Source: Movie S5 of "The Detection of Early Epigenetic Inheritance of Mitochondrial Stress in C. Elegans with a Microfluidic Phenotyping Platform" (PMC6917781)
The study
The authors built a PDMS-on-glass microfluidic chip to culture C. elegans mothers from the L4 stage and then image their first embryos, and used it to ask about mitochondrial stress in mothers given doxycycline and in their progeny. Each lane has a worm culture chamber connected to a fluidic serpentine with 25 embryo incubators, each next to an embryo trap.

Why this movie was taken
It documents the embryo-handling step of the protocol, in which S-medium is driven in pulses from the media inlet through the culture chamber into the serpentine. It is a single brightfield view through a 10× objective, with no fluorescent channel. The long horizontal channels are the serpentine; the short vertical constricted structures joining them are the incubator and trap sites (which part is which is not labelled). The study used the hsp-6::gfp strain; the strain and drug condition of this clip are not stated. It is described as real-time, but no clock or frame interval is given. Scale bar 0.15 mm.

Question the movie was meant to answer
How do embryos behave at the incubator and trap sites while medium is driven through the serpentine?

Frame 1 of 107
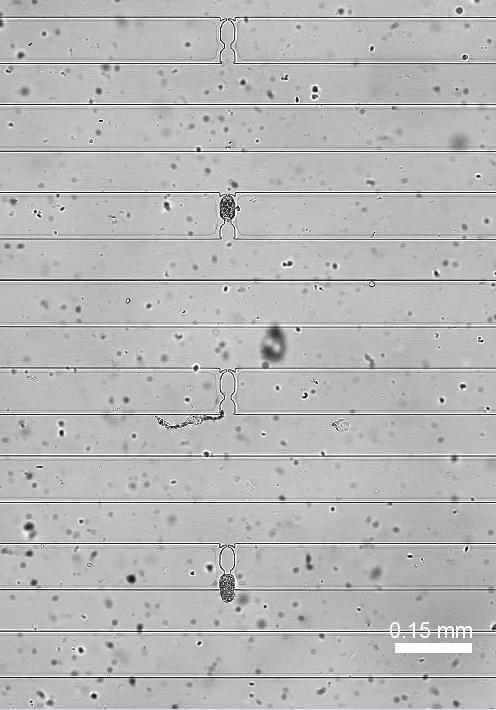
The living parts here are C. elegans embryos, each sealed in a chitin-containing eggshell that, from other work, is stiff enough to hold its oval shape yet can bend under load. Mothers lay them in the culture chamber, and pulses of S-medium carry them into the serpentine. Each vertical site joins two runs of the channel, so a pressure difference between the runs should draw fluid, and any passing embryo, into it. A loaded embryo would then be held for imaging, here as a step towards comparing mitochondrial stress in mothers and progeny. The movie tests whether flow can seat embryos without damaging them.

Two embryos are at sites now. One fills the closed oval compartment, probably the incubator, lying lengthwise with a narrow gap at its far end that would pass medium but not an embryo. The other, about 55 by 30 µm, is docked end-on in the open pocket, probably the trap, with its rear half still in the channel. The neck ahead of it is less than half its width, so entry would require the embryo, the PDMS or both to deform. Both look densely granular, as yolk-rich embryos do, but their stage cannot be read. The other two sites hold no embryo, though a strand of debris is caught at one mouth.

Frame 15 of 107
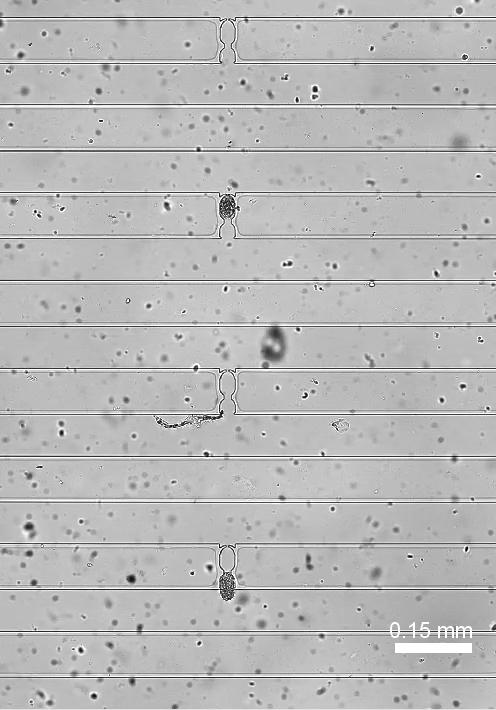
The docked embryo is starting to be driven into the neck, probably because medium pressing on its rear now exceeds the pressure on the incubator side. It has advanced only about 3–4 µm, but its leading pole has gone from blunt to tapered where it meets the constriction, while its rear has moved up by a similar amount and its overall length has barely changed. That fits local bending of the eggshell at the pole, with the embryo nearly plugging the pocket so that pressure can build behind it.

The walls around the sites and along the channels have also become more sharply doubled, and the empty incubators have widened by about 1–3 µm from roughly 27 µm. Particles nearby keep their focus, so the soft PDMS is probably bulging under a slowly rising pressure. Widening of the neck could therefore be helping.

The embryo already in the incubator responds too: its rear pole draws about 4–5 µm away from its neck while its front stays at the end gap, so it becomes shorter as its compartment widens. Medium is probably compressing it against the gap. Neither embryo shows visible rupture or leakage, and the two other sites remain without embryos.

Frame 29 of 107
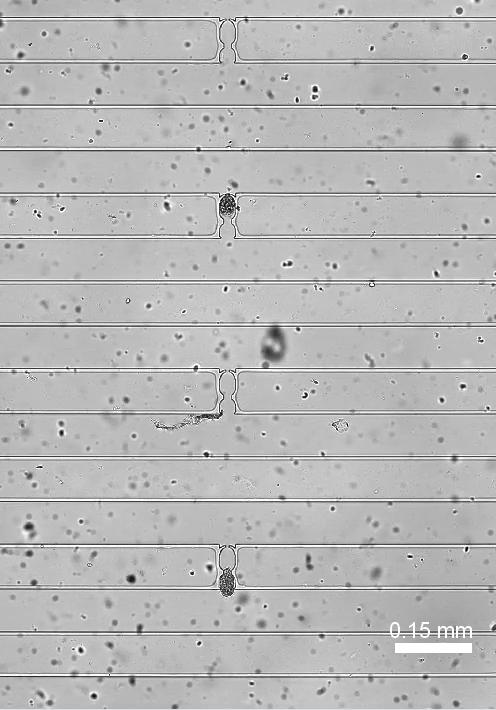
The docked embryo is now squeezing into the neck, held back by the resistance of its eggshell and the channel walls rather than swept in by flow. Its front has advanced about 7–8 µm and now projects into the neck as a nose roughly half the embryo's width. The full-width body behind still seals the pocket, so the pressure difference across it can probably keep pushing. The advance is a gradual creep, with the rear following by about the same distance and overall length almost unchanged at about 53 µm. So the embryo is being reshaped locally, probably by the shell bending and the contents shifting rearward, rather than stretched as a whole.

The channels also look wider by a micron or two, while nearby particles keep their focus, which favours PDMS bulging under pressure over a focus shift. The embryo outline remains intact, with no visible leakage, although viability cannot be judged from this.

The first embryo stays in its incubator but keeps shortening, to roughly 40 µm from about 48 µm at the start, and has become slightly broader as the walls moved apart. It is therefore also being reshaped under load, without crossing a neck.

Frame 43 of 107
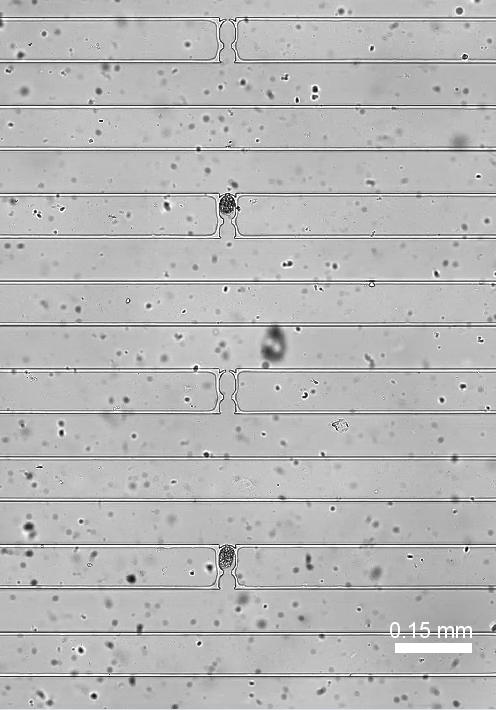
The embryo has passed the neck and is now seated in the oval compartment, which supports reading this as the incubator. It kept creeping with only its nose in the neck until frame 36, then crossed completely by frame 37, too fast for the passage itself to be caught. This looks like snap-through: once the widest part enters, elastic resistance falls and the pressure behind can drive the rest in, probably helped by the shell and PDMS springing back.

A body about 30 µm wide has cleared a neck about 12 µm wide at rest and about 15 µm when distended, so the eggshell must have yielded as well as the PDMS. The embryo lost its nose at once. It first filled the compartment lengthwise, about 50 µm long with its rear pole at the neck, then within a few frames shortened to a compact oval of about 46 µm and tilted slightly, with no visible leakage. That suggests largely elastic deformation, though not that development is unharmed.

The debris strand left the neighbouring site in the same single-frame step. The walls show no matching jump in bulge, so the coincidence need not mean a pressure surge; opening of the plugged site may have changed the local flow. The far gap stops the embryo, as it does the first one, which remains seated.

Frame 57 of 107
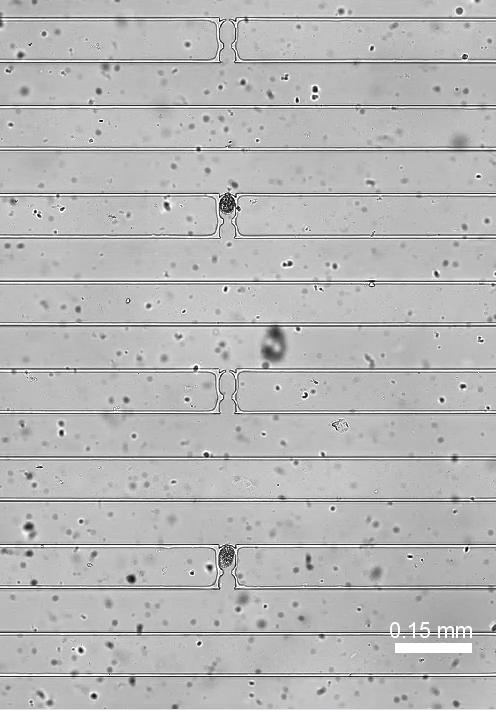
The newly loaded embryo is now settling against the far end of its incubator, probably because medium still pushes on its rear while the narrow end gap stops it. It has moved only about 2 µm further, and its leading pole now sits tightly against the gap. Its rear pole leans on one side wall, leaving a thin space along the other. Medium could probably leak through that space, so the push on the embryo should be weaker than when it plugged the neck.

The embryo keeps its compact oval shape, with the granular contents enclosed and no visible leakage. Its rear has also pulled slightly clear of the neck. Any return would require deforming it again, so the neck probably acts as a one-way catch, although no reverse flow tests this here.

The other seated embryo stays in place and no new embryo arrives, so these frames show retention rather than loading. The granular texture does not reveal whether either is dividing.

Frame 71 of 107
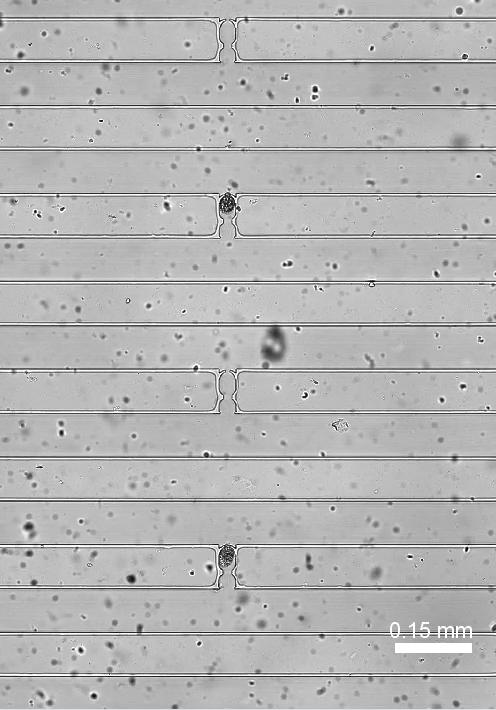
The newly loaded embryo is now held at a near balance: medium still seems to press it forward, while the end gap and side walls of the incubator hold it back. Its rear pole has crept only about 1–2 µm further from the neck and its leading pole sits marginally deeper in the gap, so the loading and settling are essentially over. The PDMS has also stopped bulging further, which suggests the pressure has levelled off. The outline stays a smooth oval of about 43 µm, perhaps slightly more compact, with no visible bulge through the gap or leakage. The eggshell therefore appears to bear this residual load without the embryo being extruded into the next run.

A wisp of material has caught on one lip of the vacated pocket, and the medium in all the channel runs has begun to darken slightly while the PDMS between them has not. Medium is therefore probably still moving and bringing in suspended material, perhaps bacteria or debris washed from the worm chamber. The surrounding particles stay fixed, so they are probably stuck or outside the channels. The first embryo also stays seated, and neither shows movement or division that would reveal its viability.

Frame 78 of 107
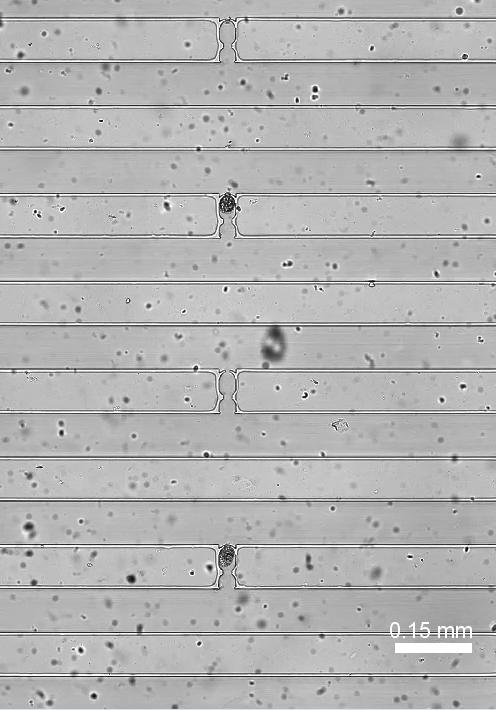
Both embryos are simply being held now, with the incubator walls and end gap balancing the push of the medium. Through this interval the newly loaded embryo neither advances nor slips back. Its length, slight tilt and contact with the gap are unchanged, so the slow settling seen earlier has effectively stopped. The channel walls stay fully bulged, which argues that pressure is steady rather than falling. If the eggshell were still yielding under this load, the leading pole should keep creeping through the gap, and it does not. The shell therefore appears to bear the load comfortably.

Medium is clearly still flowing around them. All the channel runs darken together while the PDMS between them does not, and faint streaks lie along the channels, as expected if suspended material, perhaps bacteria from the worm chamber, is being swept through. A small fleck has also lodged at the end gap of the empty uppermost site, as would happen if medium passes through an unoccupied incubator. No new embryo arrives, and the unchanged granular contents do not show whether either embryo is developing.

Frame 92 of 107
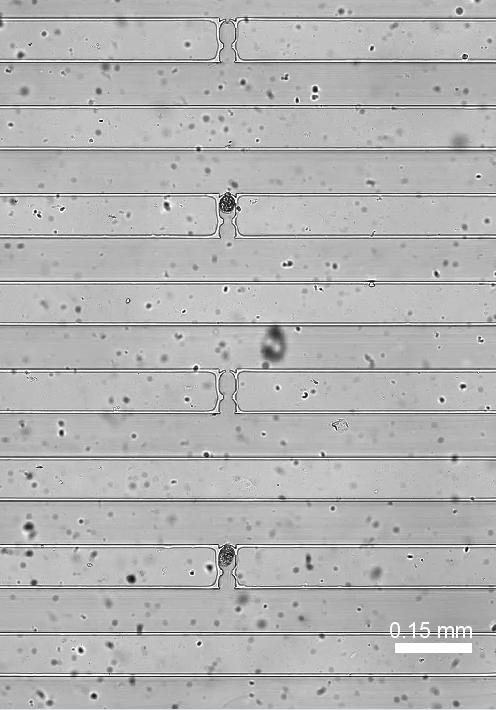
Both embryos remain held in their incubators, so the medium's push and the resistance of the walls and end gap still balance. The newly loaded embryo keeps the same length and tilt, and any advance of its leading pole into the gap is at most about 1 µm, too small to call renewed creep. The PDMS stays bulged to the same degree, so this extends the evidence that its eggshell is not progressively yielding under a steady load, although the pressure itself is unknown.

Medium keeps moving through the system. The channels are at their darkest and most streaked in this interval, and the streaks follow the channel axes but turn lengthwise in the pocket and neck behind the embryo, while the PDMS between channels stays clear. That pattern fits suspended material carried by flow, some of it probably leaking past the embryo. The wisp has left the lip of the vacated pocket, and a new piece of debris has caught at the mouth of the neighbouring empty site. This flow does not dislodge or extrude either embryo, and the leak could keep each bathed in fresh medium.

No further embryo arrives, and neither seated embryo shows leakage, movement or a resolvable division.

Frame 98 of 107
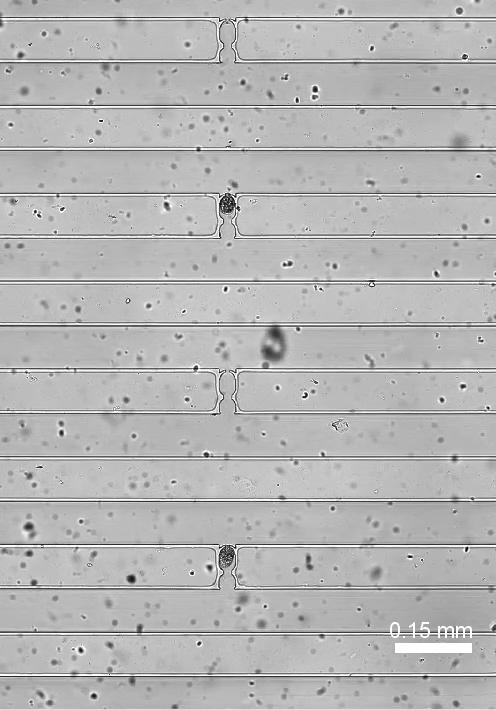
Both embryos are now easing back from the end gaps of their incubators, probably because the pressure pulse is starting to fall and the load on their rear poles has dropped. The newly loaded embryo has retreated about 2–3 µm: its leading pole, which had been pressed into the gap, now sits just inside it with a rounder outline, and its rear pole has moved toward the neck. Its length stays near 42 µm, so it has mostly shifted as a body, and any shell recoil is confined to the leading pole. The first embryo pulls back slightly too.

The PDMS walls began to relax at about frame 95, as the embryos moved, and the channel below has narrowed by a micron or so. The channels are also clearing of suspended material, but faint streaks remain along them, so medium is probably still moving. Only part of the wall bulge has gone, so the embryos are partly rather than fully unloaded. This suggests the earlier hold was under sustained load. The narrowing neck still retains the embryo, the first partial test of the catch, although stronger reverse flow has not been applied. No leakage is visible.

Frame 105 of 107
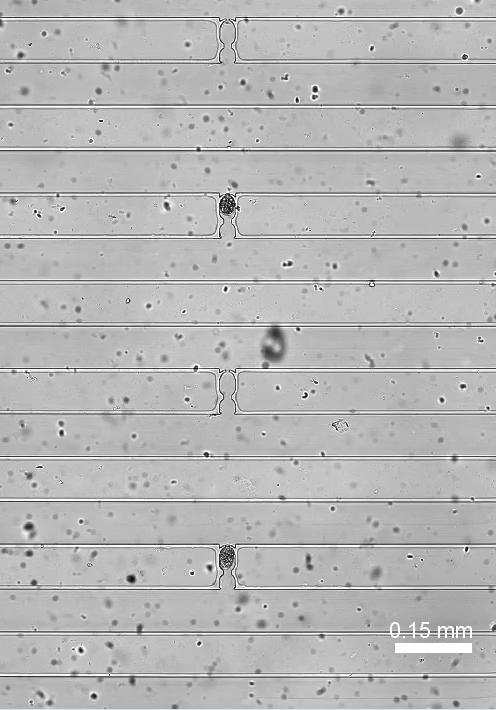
The newly loaded embryo has backed off the end gap and now rests loosely within its incubator, probably because the pressure on its rear pole has fallen further. It slipped back another 2–3 µm and rotated out of its tilt to lie along the incubator axis, mostly early in this interval, and then held still. Freed from the wall contact that held it askew, it probably swung into the best-fitting position. The shift may reflect slight backflow as the PDMS relaxes, or recoil of the shell.

The channel walls are still relaxing but remain about half as bulged as at the height of the pulse, and faint streaks persist along the channels. Some pressure and flow therefore probably remain, too weak to hold the embryo against the gap. Its rear pole now sits just above the neck without entering it, which supports the catch: what little backward force acts here cannot reshape the embryo enough to escape, although strong reverse flow remains untested. Its outline is a smooth oval of about 43–45 µm, so any lengthening since the hold is slight, and no leakage is visible.

The first embryo also remains seated. Loading therefore leaves the eggshell apparently intact, but without visible division or movement, viability is still unknown.

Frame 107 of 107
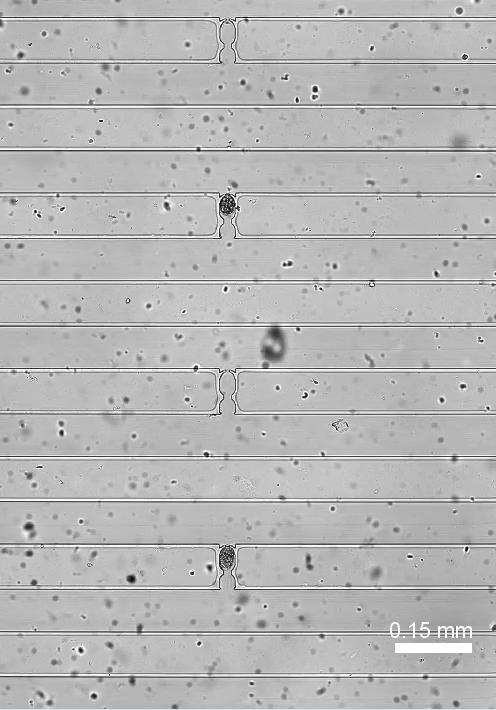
Both embryos are at rest in their incubators, with no visible sign that the medium is still shifting them. Over these last frames the newly loaded embryo keeps its position, its alignment with the incubator axis and its smooth oval outline. The channel walls are still narrowing slightly and remain about half as bulged as during the hold, so relaxation of the chip is unfinished when the clip ends. The embryo's rear pole stays just above the neck without re-entering it, which shows retention at low load but does not test the catch against stronger reverse flow.

Faint streaks strengthen a little along the channels and lengthwise behind this embryo, but not in the PDMS between channels. Some suspended material is therefore probably still being carried by flow, too gently to move either embryo.

Overall, the movie shows one embryo deforming through the neck, seating and staying put as the load eases, while the other is retained throughout. Neither eggshell visibly ruptures, but without division or movement to follow, the clip cannot show whether development or mitochondrial stress is affected.

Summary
*C. elegans* embryos are enclosed in thin eggshells (300–400 nm) that resist indentation increasingly strongly but bend by several micrometres before rupture (PMC7196560). Medium pressing on an embryo that plugs the trap can therefore drive it through a narrower neck into the incubator. At frame 1, one embryo was docked and another already occupied an incubator. As the PDMS bulged, the docked embryo crept forward and formed a nose in the neck (frames 15–36), then crossed completely between frames 36 and 37, probably by snap-through. It shortened and tilted within a few frames, settled against the end gap by frame 71 and held there through frame 92 while the walls stayed fully bulged. From about frame 67 the channels darkened and became streaked, probably as flow swept suspended material through them. As pressure apparently fell from about frame 95, the embryo backed off (frame 98), aligned with the incubator by frame 105 and rested there at frame 107. The first embryo shortened under load but stayed seated, and neither visibly leaked. The walls were still about half as bulged at frame 107, so pressure had probably not fallen fully. No clock is shown, so times are frame numbers.

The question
The movie answers this partly. It clearly shows one embryo passing from trap to incubator (frames 36–37), stopping at the end gap (frame 71) and staying behind the neck as the load apparently eases (frames 98–107). The first embryo shows retention throughout. The passage takes less than one frame interval, so its course is not resolved. No embryo arrives from the serpentine, so capture from flow is not shown, and the other two sites receive only debris. Pressure is inferred from wall and embryo movement, and flow from debris and from streaks confined to the channels. Strong reverse flow is not tested. Intact outlines argue against gross rupture, but without division or movement they cannot establish viability.

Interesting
1. The loaded embryo shortened from about 55 to 43 µm and barely recovered. The first embryo shortened by roughly 8 µm, mostly before frame 29, although it crossed no neck, and broadened slightly as its incubator widened from about 27 to 31 µm. Both may also have thickened in depth as the roof lifted, tilted, or lost fluid. I am fairly sure of the shortening and unsure of the cause. Confocal volumes with a labelled membrane, taken at measured pressures, would separate these.

2. Slow creep followed by passage in a single frame suggests an elastic threshold, perhaps set by the eggshell. Debris left a neighbouring site in the same step, but the wall bulge rose smoothly through it, which argues against a large pressure surge. In another movie of this study two docked embryos also entered their incubators abruptly, at different times. I am moderately confident. High-speed imaging under a pressure ramp, comparing intact and shell-weakened embryos with stiff beads, would test it.

3. The leading pole rounded up when it left the gap, suggesting elastic recovery of the shell. I am moderately confident of this. Repeated load cycles, followed by scoring division timing, hatching and *hsp-6::gfp* against unloaded siblings, would show whether recovery is complete and whether squeezing itself causes stress.

